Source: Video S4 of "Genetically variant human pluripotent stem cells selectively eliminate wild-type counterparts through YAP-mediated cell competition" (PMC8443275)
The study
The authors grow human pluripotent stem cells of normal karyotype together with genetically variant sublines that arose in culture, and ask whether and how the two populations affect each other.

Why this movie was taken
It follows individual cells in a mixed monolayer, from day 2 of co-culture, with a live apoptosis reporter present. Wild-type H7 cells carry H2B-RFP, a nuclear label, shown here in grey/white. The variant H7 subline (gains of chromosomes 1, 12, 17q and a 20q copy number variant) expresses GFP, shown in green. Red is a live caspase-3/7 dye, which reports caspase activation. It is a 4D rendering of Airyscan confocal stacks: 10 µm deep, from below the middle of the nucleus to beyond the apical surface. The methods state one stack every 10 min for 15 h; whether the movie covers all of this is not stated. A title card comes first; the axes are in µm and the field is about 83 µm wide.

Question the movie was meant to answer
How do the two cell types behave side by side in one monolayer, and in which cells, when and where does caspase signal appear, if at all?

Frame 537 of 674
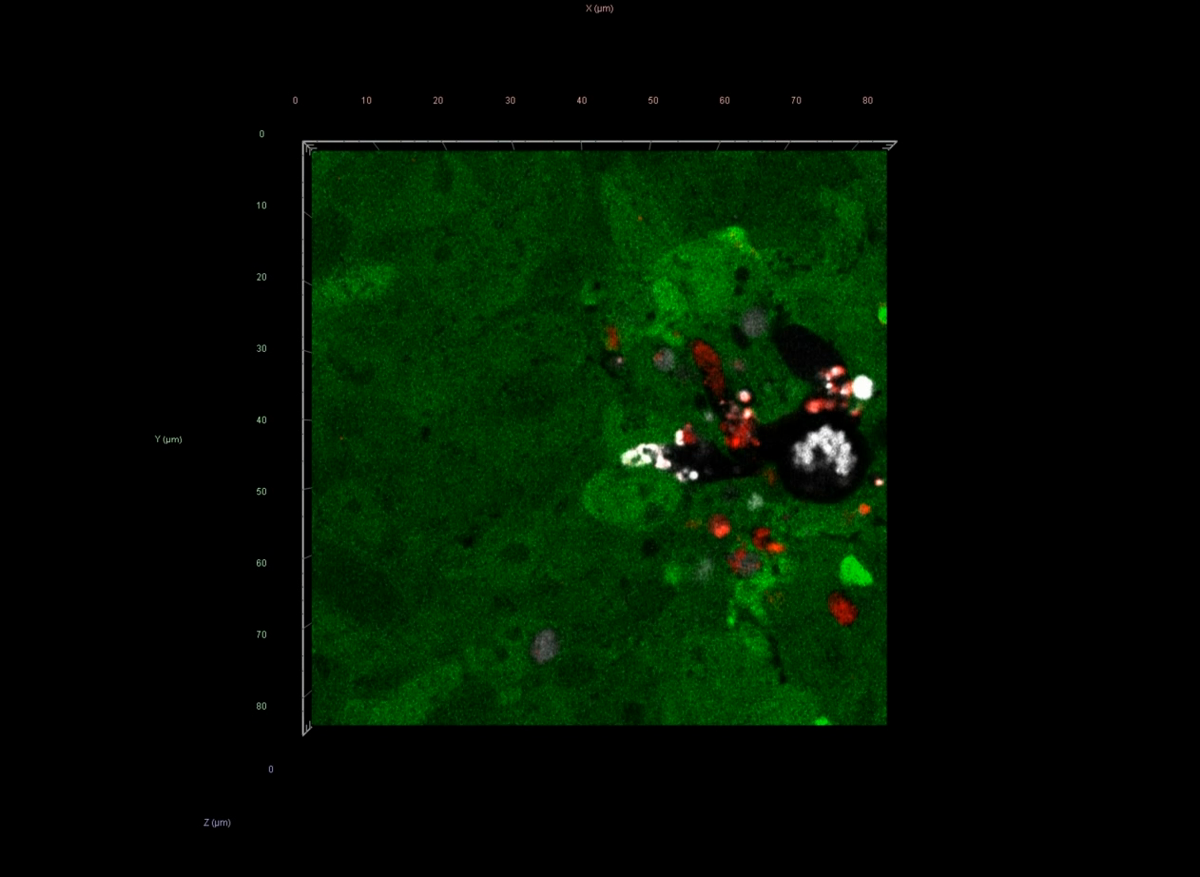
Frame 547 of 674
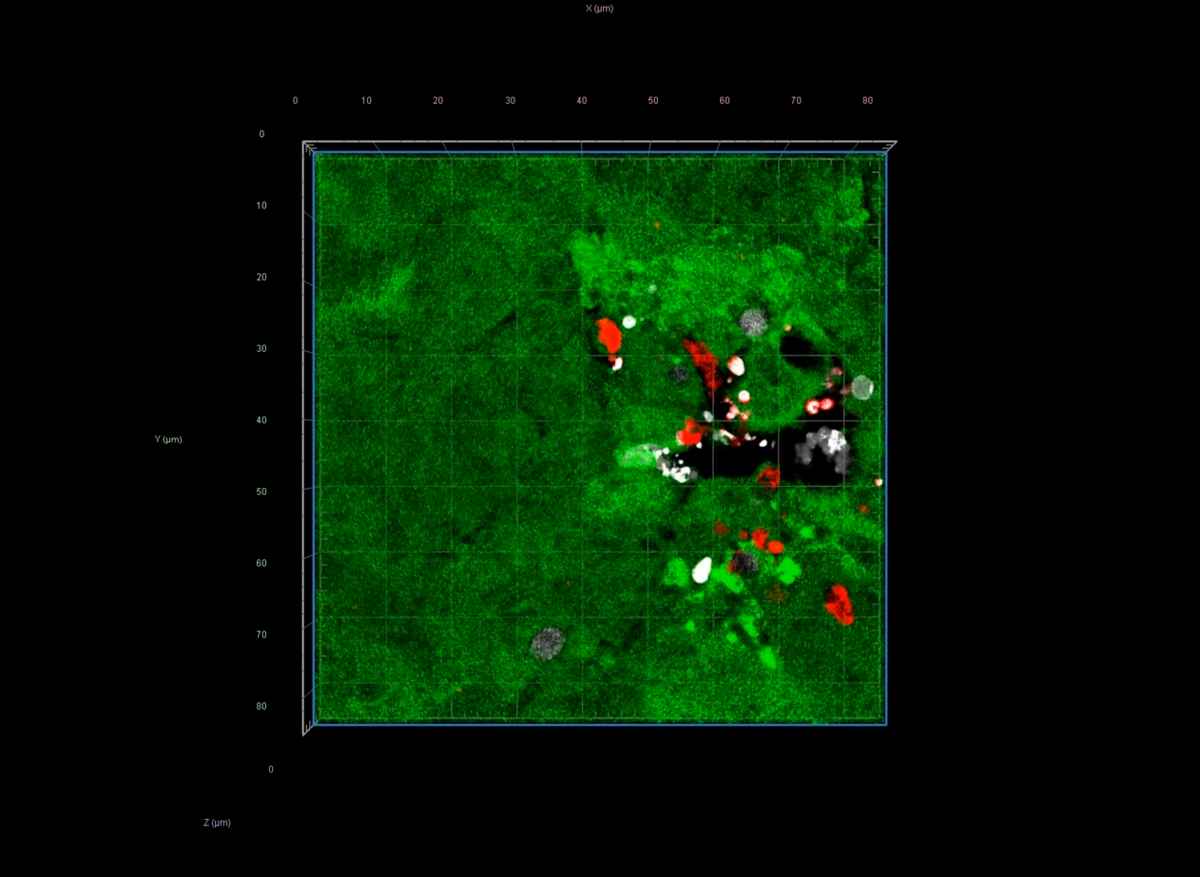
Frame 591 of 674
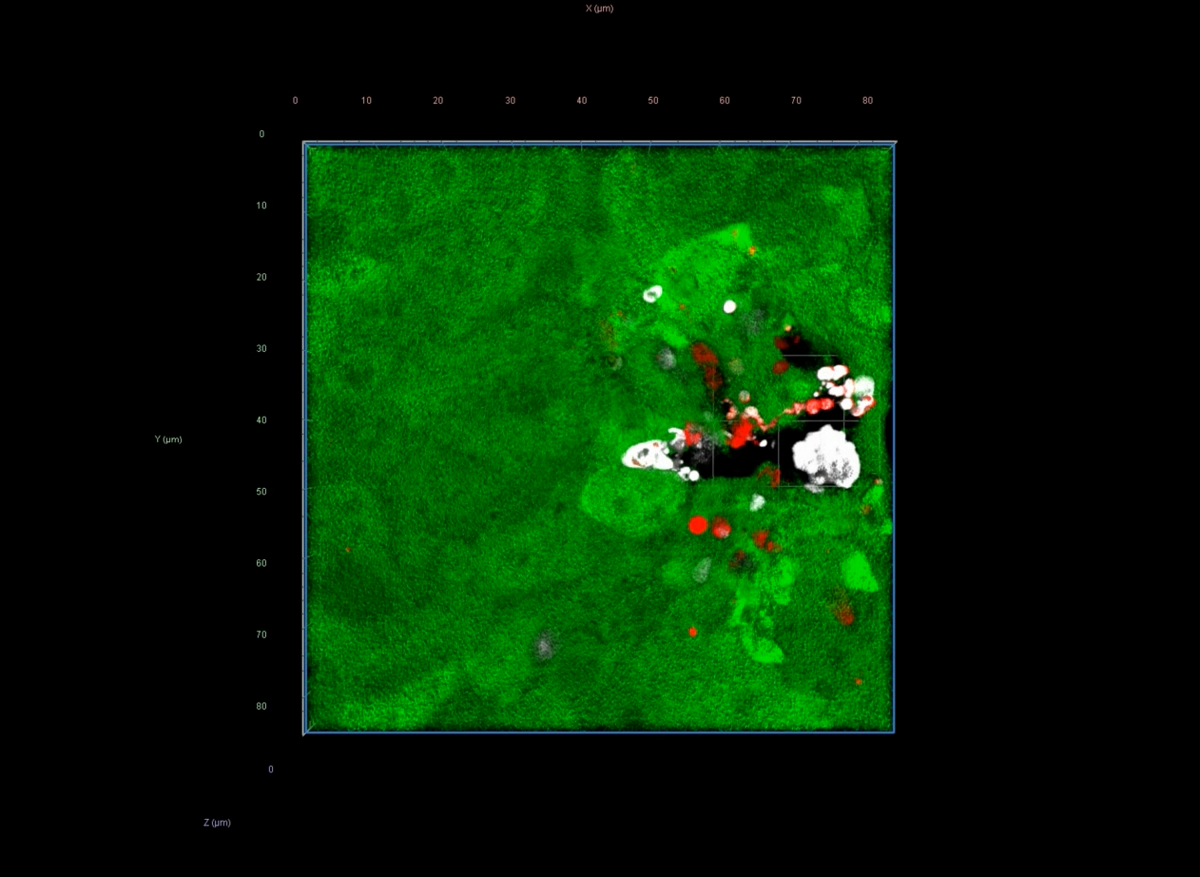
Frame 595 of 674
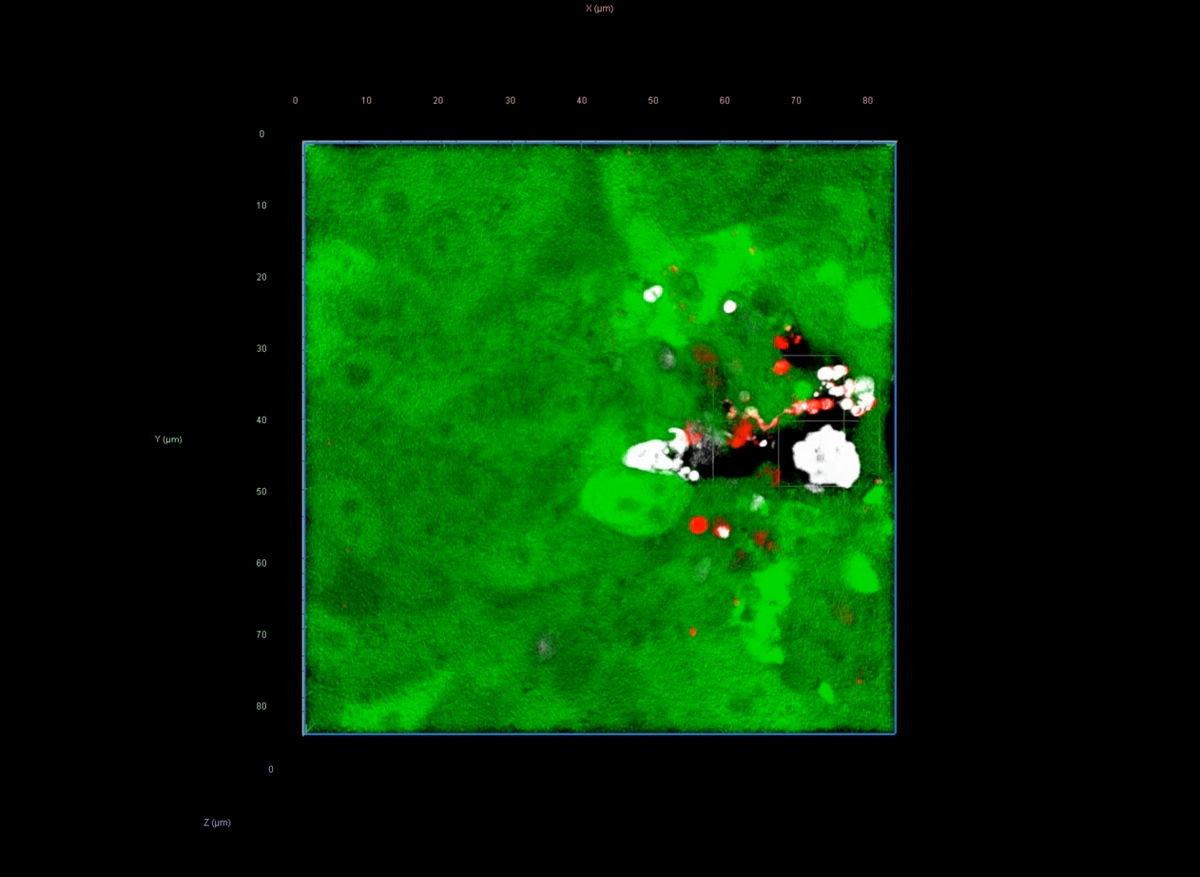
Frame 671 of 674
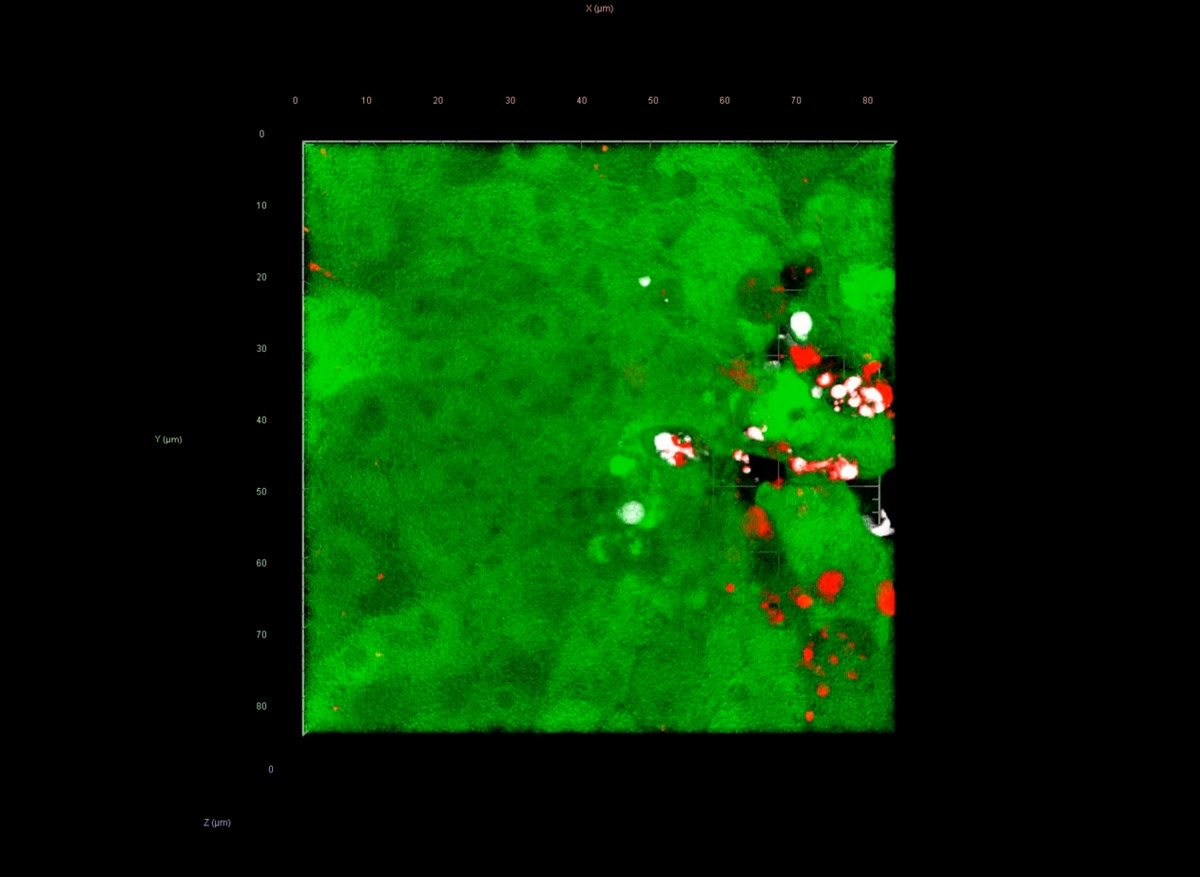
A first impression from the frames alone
A GFP-bright variant rounds up and breaks into round bodies and rings, apparently without caspase-3/7 signal, as the wild-type cell it touches fragments. Frames: an oval GFP body with nucleolus-like dark spots (595) rounds and brightens (613), becomes several GFP-bright spheres (632), then rings and a bright crescent around a grey H2B body (651), and is mostly gone by 671. The adjoining wild-type nucleus fragments over the same period. No clear caspase signal marks the GFP bodies. Inference: this could be caspase-negative death of a variant, death of a variant that has engulfed a wild-type remnant, or rounding and division followed by movement out of the stack. If it is death, elimination at the border is not strictly one-way, and the winner may pay a cost for contact or corpse uptake. The background does not predict this.

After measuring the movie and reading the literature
A bright "winner" cell breaks up beside losers
One green variant stem cell at the edge of a dying wild-type island balloons and breaks into unequal bodies that mostly fade, which looks like ordinary cell death, but the movie's opaque green rendering can hide the caspase dye, so it cannot show that caspase was absent.

The tests that would decide this claim cannot be run on the movie: it has no membrane dye, no variant nuclear marker and no separate caspase channel. What follows rests on one cell in one movie.

At the tip of the shrinking wild-type island sits a GFP-bright variant cell with nucleolus-like dark spots. The first reader saw it round up, break into spheres and rings and vanish without caspase signal while its wild-type neighbour fragmented.

The breakup is real, but the dates need correcting. Frames 479-607 show one frozen moment while display and clipping depth change, and the brightening from 591 to 595 belongs to that. Time resumes at 609 for 19 stacks, about three hours at 10 min each. In one step, 611 to 615, the oval becomes a saturated two-lobed body. Area above a fixed green threshold rises from 41 to about 100 um2, splits into unequal pieces and falls to 7 um2, with a rebound to 27 at 653, while undisturbed monolayer stays flat. One sphere gains a dark centre and fades. The "crescent" appears separately at 629-633 and may be another cell.

Unequal, fading bodies resemble apoptotic fragmentation more than division; apoptotic hESC blebs are bright, slow to retract and accompanied by caspase-3/7 activation. One similar cluster, at frames 107-121, has red puncta beside it and a red crescent there by 125. The two-lobed form, the rebound and the second body count against a simple death, and movement out of the stack is not excluded.

Absence of caspase is not established. Before breakup the oval has no red in any view, and Fig 3A at +12 h agrees, but that precedes the event. Afterwards almost no red touches the green bodies, and red does show over green elsewhere. Yet of nine caspase objects bright in the deep slice, two lose all red and two more lose most of it in the full-stack view of the same moment. Deep caspase signal could have been missed.

A white H2B body lies beside the cell from 615 and on or in the second green body at 651-663. Uptake before breakup is not shown, and a cost of contact is untested.

The paper never describes this breakup. It does plot a low percentage of caspase-positive variants, unchanged by co-culture or compression (Figs 1E, 3E, 3G), and a sporadic variant death fits that. The other movies cannot test it.

Verdict: one real morphological event, most likely ordinary variant death with caspase unreadable; no support for a cost of winning. Raw stacks would settle the caspase question.

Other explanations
(1) Rounding and division, or two or more cells moving through the 10-um stack: about 25%. For: two-lobed form at 615, second green body at 629-633, rebound at 653. Against division: nucleoli visible one 10-min step before the two-lobed form, unequal pieces, fading rather than spreading. Overlap with a second cell is likely for the crescent. Movement out of the stack would also look like fading and is not excluded.
(2) Death caused by contact or corpse uptake: about 10%. For: a white H2B body lies beside the cell from 615 and on or in a second green body at 651-663. Against: uptake is not shown to come first; population counts show no excess variant caspase; n = 1.
(3) Death truly without caspase-3/7: about 5%. For: oval negative in every view before breakup; no red in the bodies after. Against: the first null precedes the event and the second fails the occlusion control.
(4) Display artefact: explains 591->595, not 609-671, where background green is flat.

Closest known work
Nearest: PMC8443275 (source; opened). Same: cell shown before breakup in Fig 3A; low variant apoptosis plotted and unchanged in co-culture. Differs: this single breakup is not described. PMC6414319 (passages opened): apoptotic hESC blebs bright, slow to retract, caspase-3/7 positive; freshly plated cells, no competition. PMC4110749 (passages opened): time-lapse of death after division in normal and adapted hESC, reduced in adapted cells; no mixed-culture winners. Listings only, not opened: PMC6411485 (mitotic arrest causes rapid apoptosis in hPSC), PMC11059358 (entosis review), PMC4848481 and PMC8137148 (mechanical competition). My searches found no report of winner death from corpse uptake in hPSC. What is left as new: one undescribed example of a variant breakup, with no established cause.

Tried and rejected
Brightening at 591-595 as biology: rejected, display change on a frozen time point. Absence of red as evidence of caspase-negative death: rejected, the same view removes all red from 2 of 9 known caspase objects and most from 2 more. Gain drift: rejected, reference green flat. Simple two-daughter division: disfavoured, not excluded. Replication in other movies: not possible. Searches on winner death, uptake and entosis in hPSC gave no direct match.

